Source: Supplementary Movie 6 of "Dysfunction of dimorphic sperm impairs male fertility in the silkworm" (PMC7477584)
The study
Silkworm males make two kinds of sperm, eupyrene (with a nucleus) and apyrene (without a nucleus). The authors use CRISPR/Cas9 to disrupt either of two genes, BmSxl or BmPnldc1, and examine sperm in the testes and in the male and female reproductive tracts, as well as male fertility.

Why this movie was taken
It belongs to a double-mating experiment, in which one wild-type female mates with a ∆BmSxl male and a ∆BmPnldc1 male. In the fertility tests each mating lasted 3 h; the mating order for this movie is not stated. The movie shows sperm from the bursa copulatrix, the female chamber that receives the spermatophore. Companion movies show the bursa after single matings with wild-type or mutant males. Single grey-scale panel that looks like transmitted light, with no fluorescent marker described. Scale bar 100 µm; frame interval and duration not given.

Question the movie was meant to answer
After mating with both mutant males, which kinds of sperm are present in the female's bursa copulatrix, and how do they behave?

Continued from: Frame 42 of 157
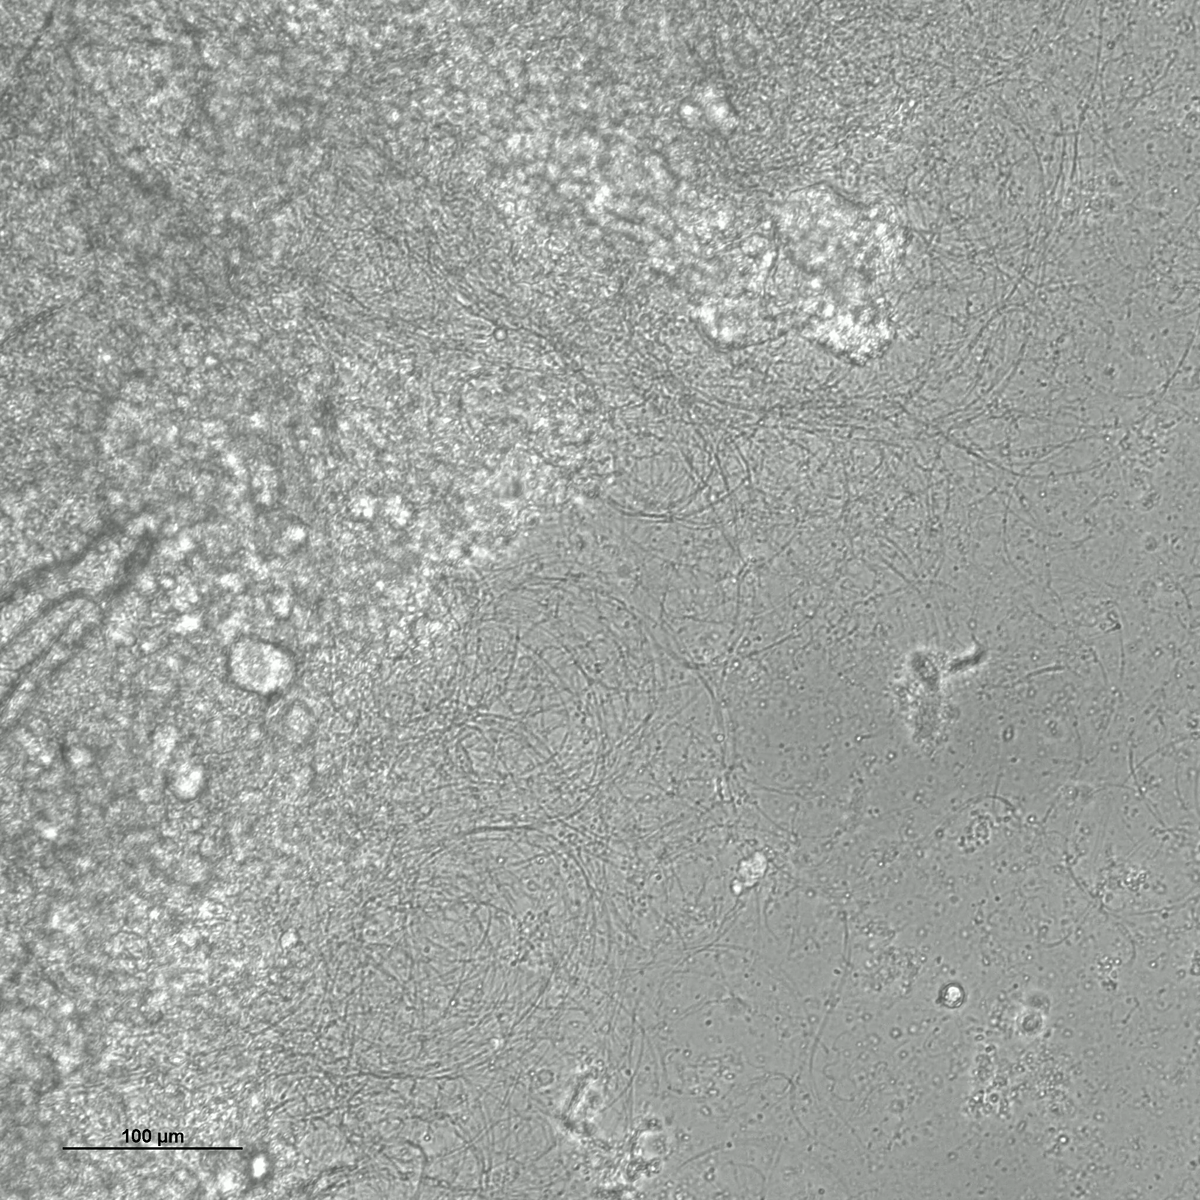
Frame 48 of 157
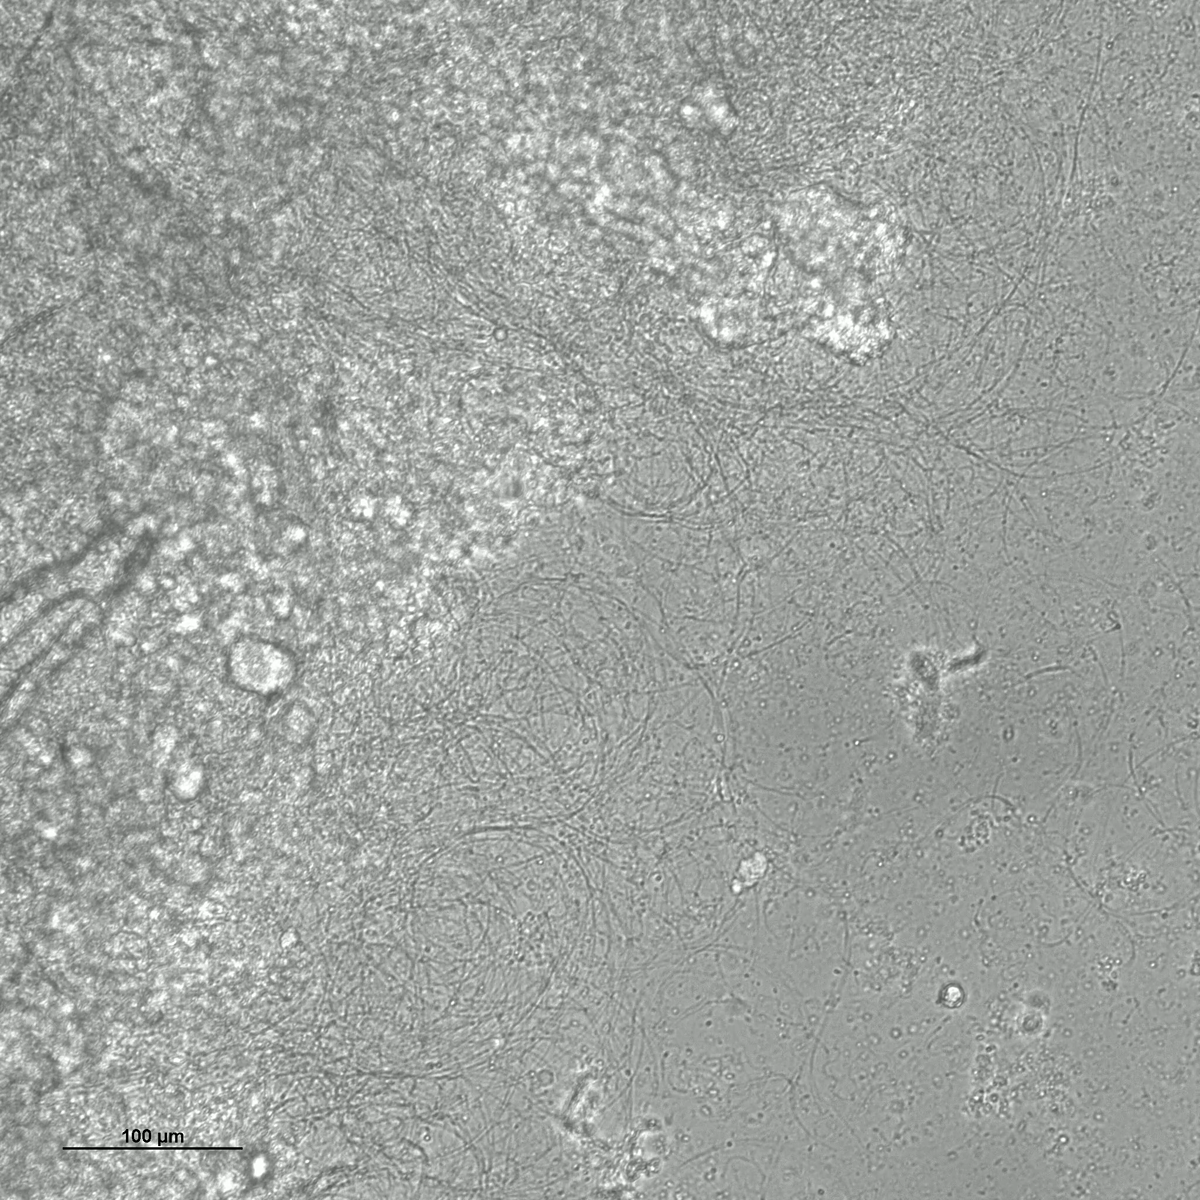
The motile sperm stay busy close to the granular mass, and the open fluid remains quiet. Beyond the debris fragment, the clearest long single sperm keep their curves to within about a micrometre; one fainter filament near them changes outline slightly, which could be weak bending or a change of depth. Single long sperm in uncrowded fluid are thus nearly still, so their stillness in the whorls is not simply due to crowding.

In the lowest whorl the central rings are a little easier to follow than at their faintest, although not restored. The star-like convergence in the whorl above stays where it was. The band and its shallow loop beneath the bright clump keep their courses, and the thicker strand keeps its place and shape, so there is still no sign of bundle release.

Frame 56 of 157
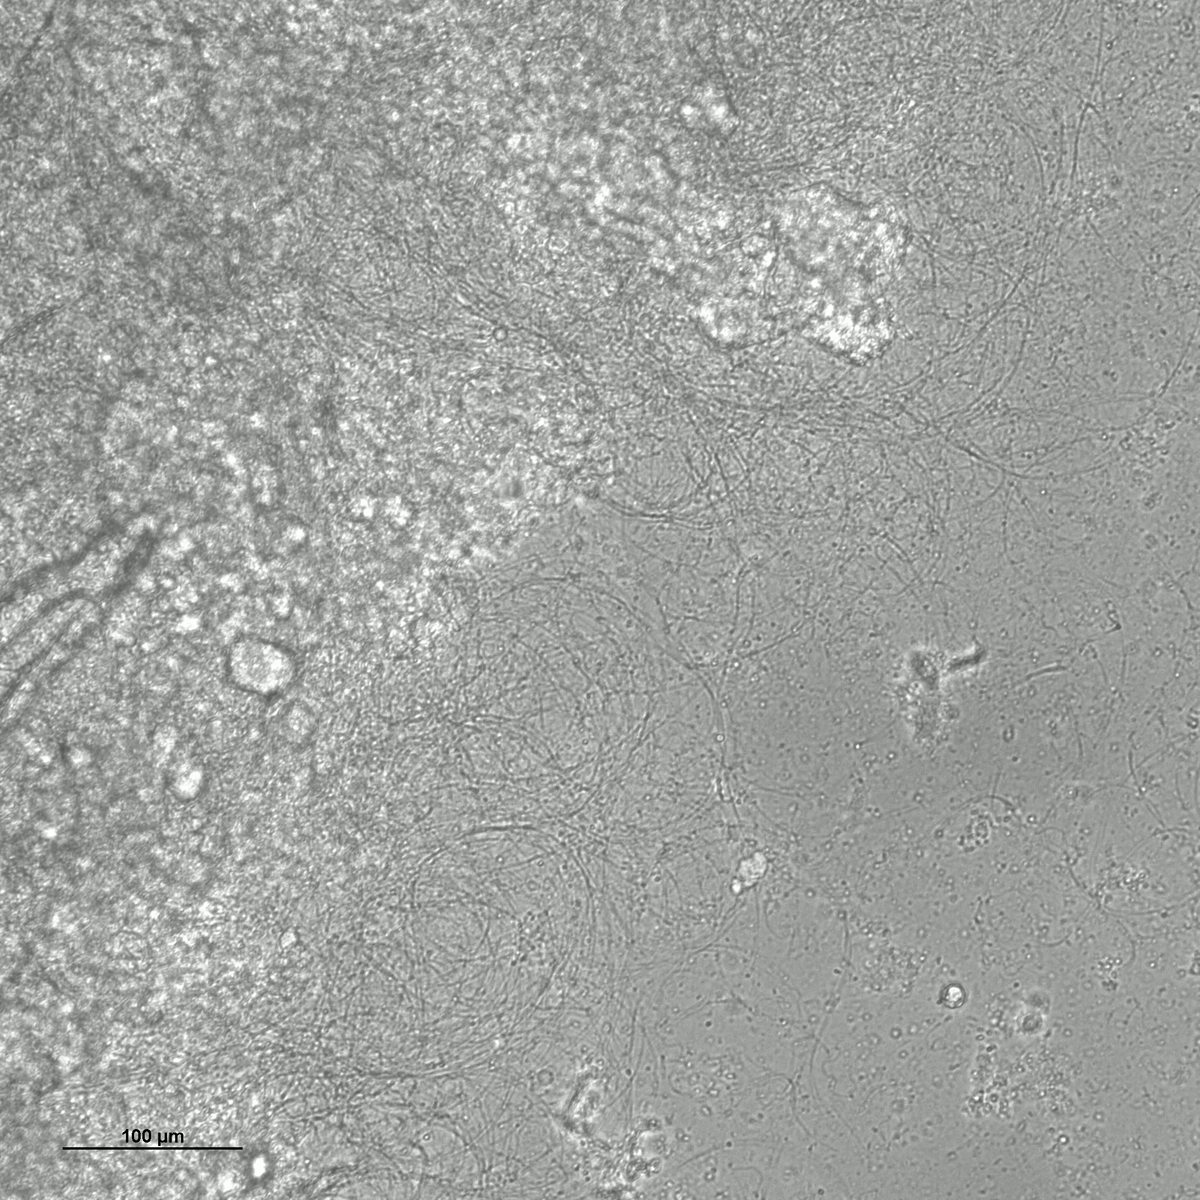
The long sperm now show clearly as a fixed framework. In the upper of the two lower whorls, the star-like meeting point stays in the same place, with the same main arcs running from it, while fine elements keep changing between them. A tangle, sticky secretion or simply the place where these sperm leave the granular mass could hold it; overlap at different depths could also contribute.

In the lowest whorl the central rings remain faint, much as they were at the start of this interval, and the outer boundary does not spread. Beyond the debris, the clearest single long sperm hold their curves. The small sperm thus go on beating around and over long ones that hardly move, without carrying them anywhere in this preparation. The thicker strand remains unchanged, still without visible bundle release.

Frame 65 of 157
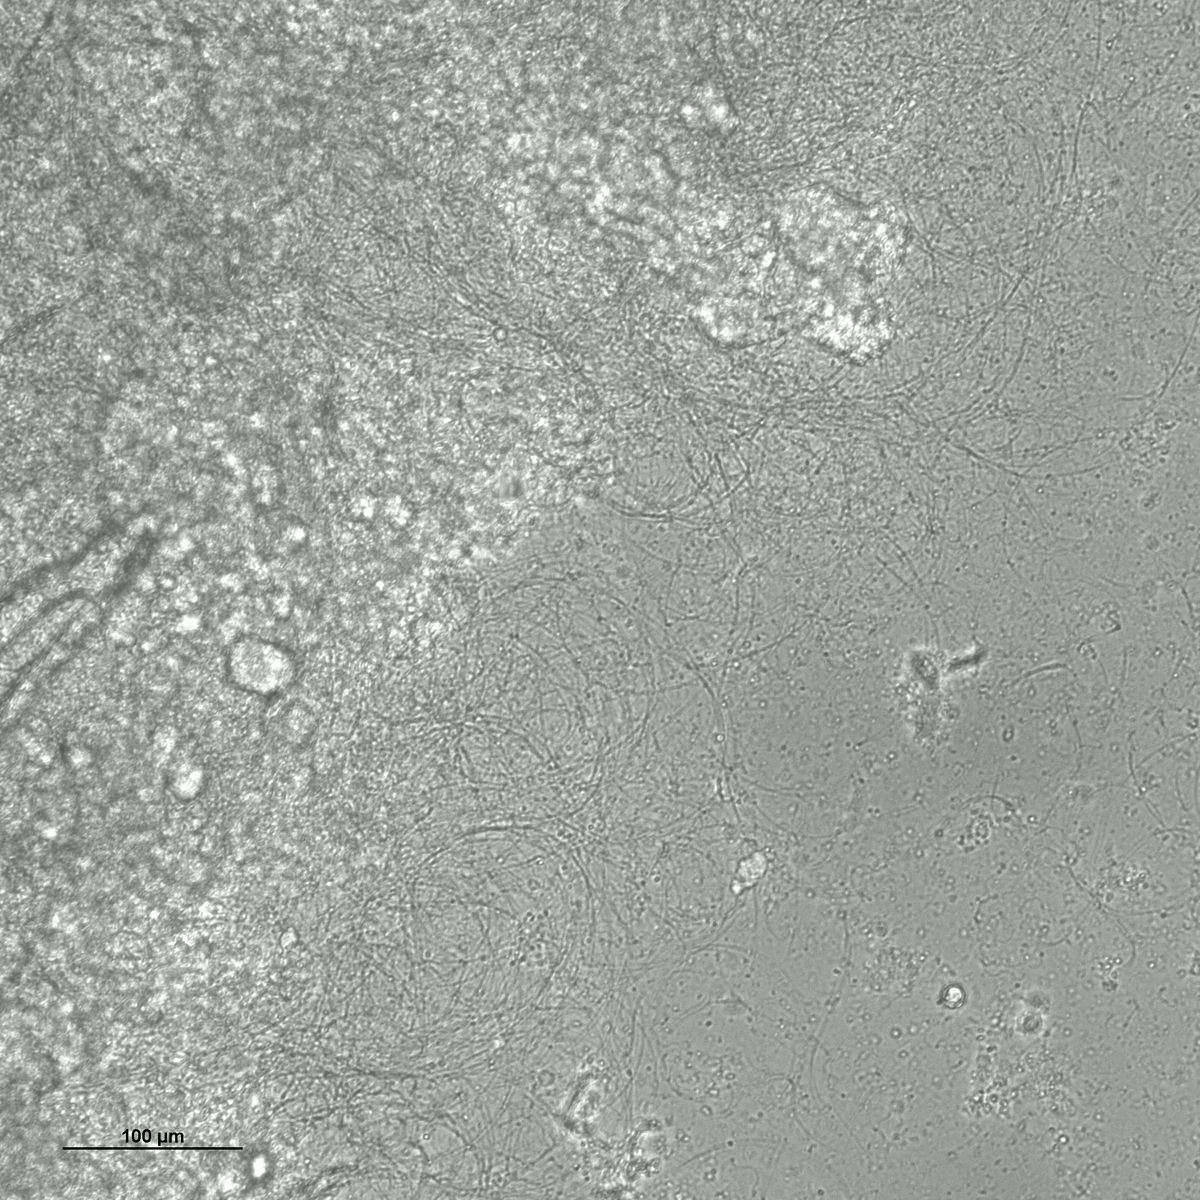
The system does not visibly change its arrangement here. Small motile sperm keep the fine texture moving around the whorls, while the long sperm keep their positions: the thicker strand, the band beneath the bright clump with its branch point, and the star-like meeting point all hold. The arcs of the upper whorl do not become tighter or better aligned, and the central rings of the lowest whorl are only slightly clearer.

This steadiness is informative. The small sperm have been beating among the long ones throughout, yet the long ones neither loosen from the mass nor drift into the fluid. If the small sperm are apyrene, as seems likely, any help they give eupyrene transport does not appear here as bulk carriage; in the living female, the bursa's own contractions and the duct may be needed as well.

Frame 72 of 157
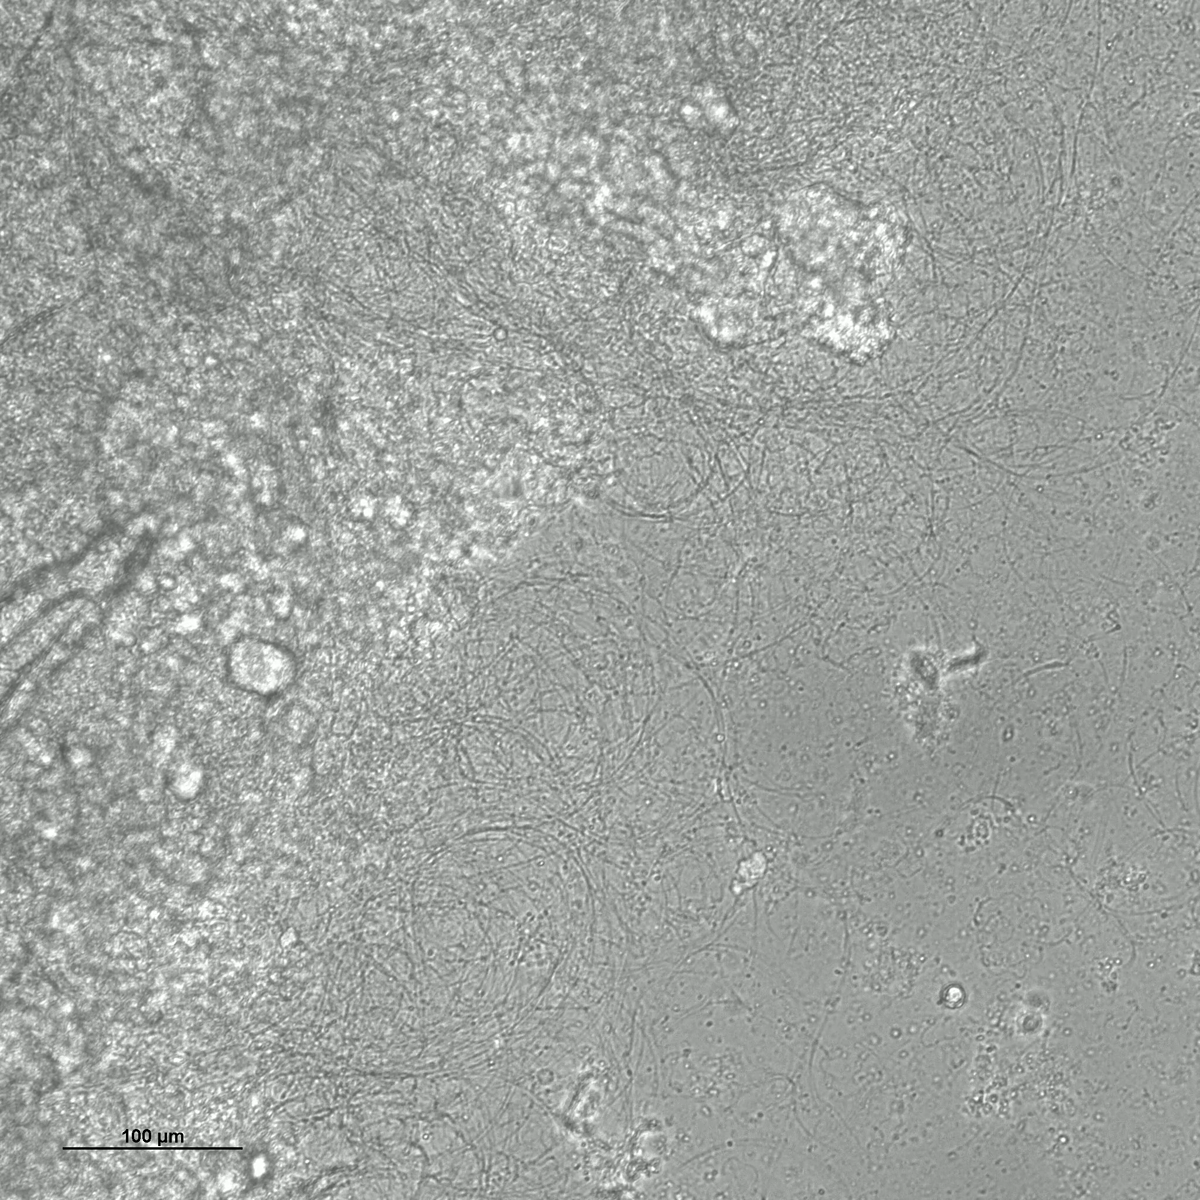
The small sperm remain most active beneath and beside the bright clump, and the long sperm around them hold. The band beneath the clump keeps its course, and past its branch point the shallow loop of long sperm that reaches into the fluid is still there, in place to within about half a micrometre. The small whorl at the granular edge keeps its curved outline. Fine elements shifting over these strands make them look more or less crossed from moment to moment.

In the two lower whorls the curved arrangement becomes a little easier to see by the end, in the upper as well as the lowest, as the veil of fine moving sperm thins in places or a few long sperm are nudged. The star-like meeting point persists. The short filament beside the debris has begun to edge sideways by a micrometre or two, and the thicker strand is still, with no visible bundle release.

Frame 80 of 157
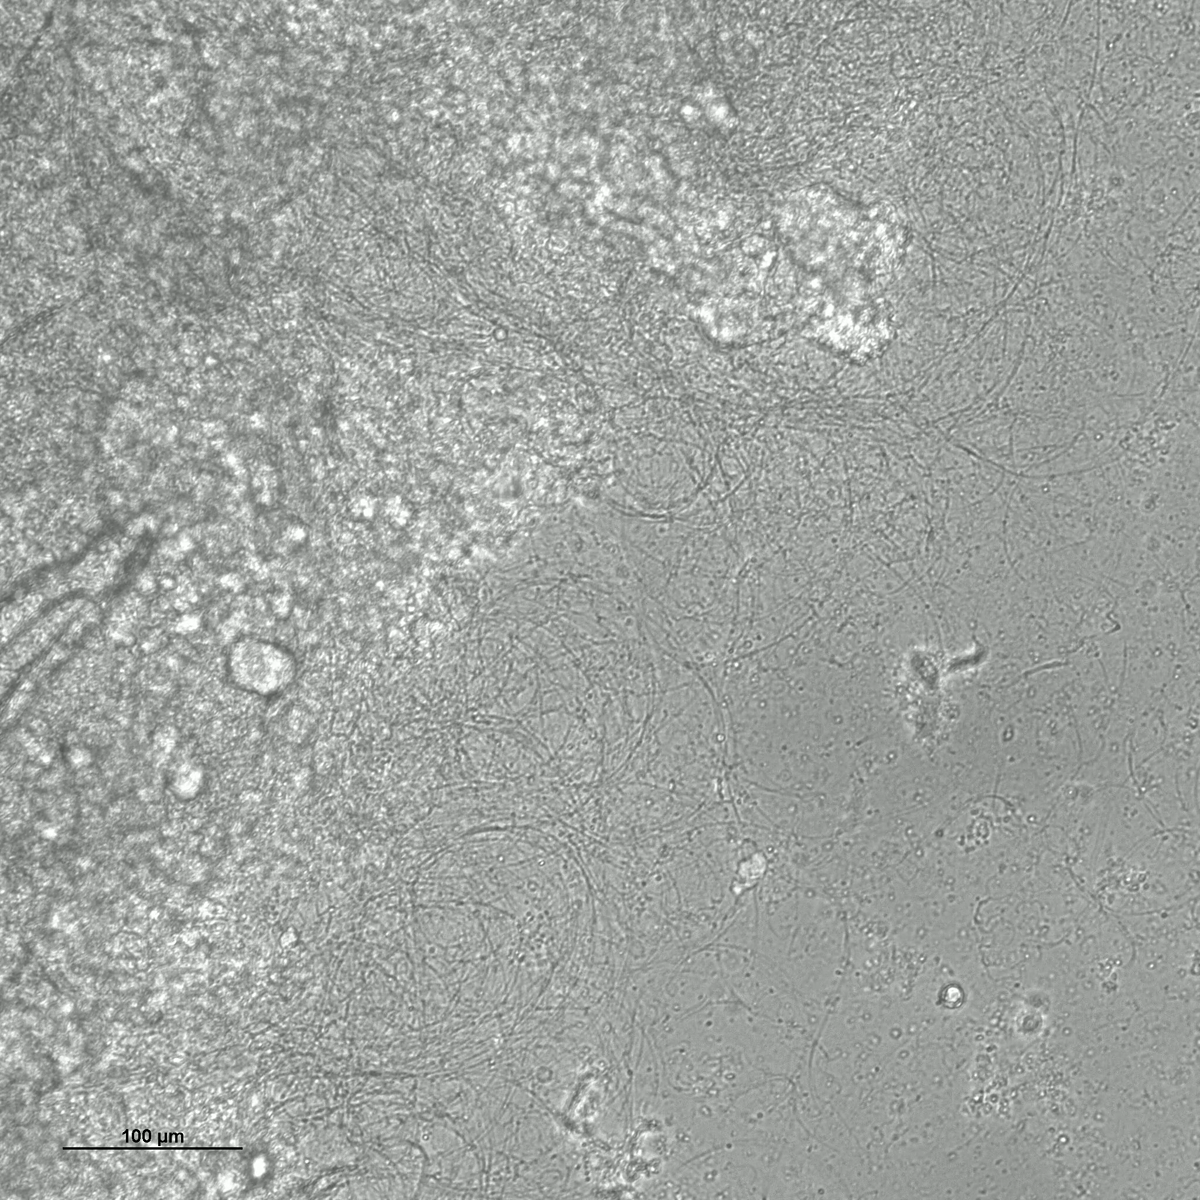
The long sperm held beneath the bright clump stay where they were. The shallow loop past the branch point reaches into the open fluid along the same path as before, and the band behind it holds its course. These sperm are therefore lying quietly, perhaps attached at the mass, and there is no sign that their free ends sweep out and back.

Movement remains with the small sperm between them. In the lowest whorl the central rings vary in clarity from frame to frame and end fainter, inside a stable rim, as fine elements pass over the centre. The star-like meeting point in the whorl above persists. The thicker strand between the whorls stays still. No bundle opens, and the sustained motion again resembles the small-sperm motion of the ∆BmPnldc1 companion movie more than anything seen after ∆BmSxl mating.

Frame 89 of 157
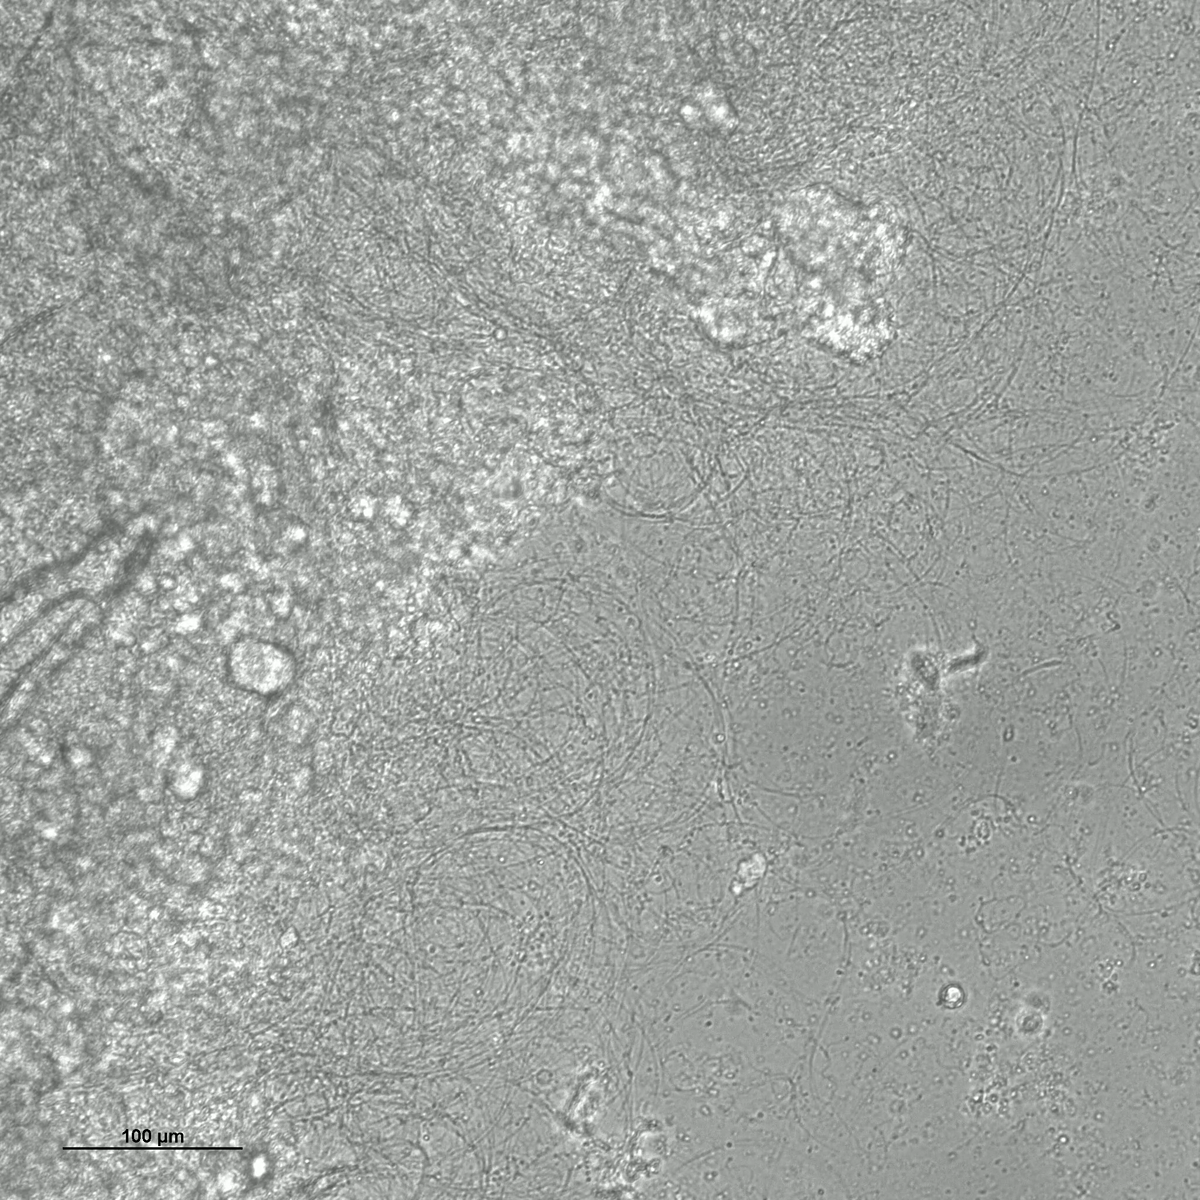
The upper of the two lower whorls shows its curved order best here. By the end of this interval its long sperm read as nested arcs along the side facing the open fluid, more concentric than at any sampled moment before. They may have been nudged into line by their motile neighbours, or fewer small sperm may be covering them; small depth changes could help. The star-like focus on the opposite side stays in place. The lowest whorl keeps its rim and its faint centre, so a uniform focus change is a poor explanation.

Beneath the bright clump, the shallow loop reaching into the fluid and the band behind it both hold. The thicker strand stays still. Long sperm thus make small local adjustments at most, while the small ones keep moving, with neither net advance nor visible bundle release.

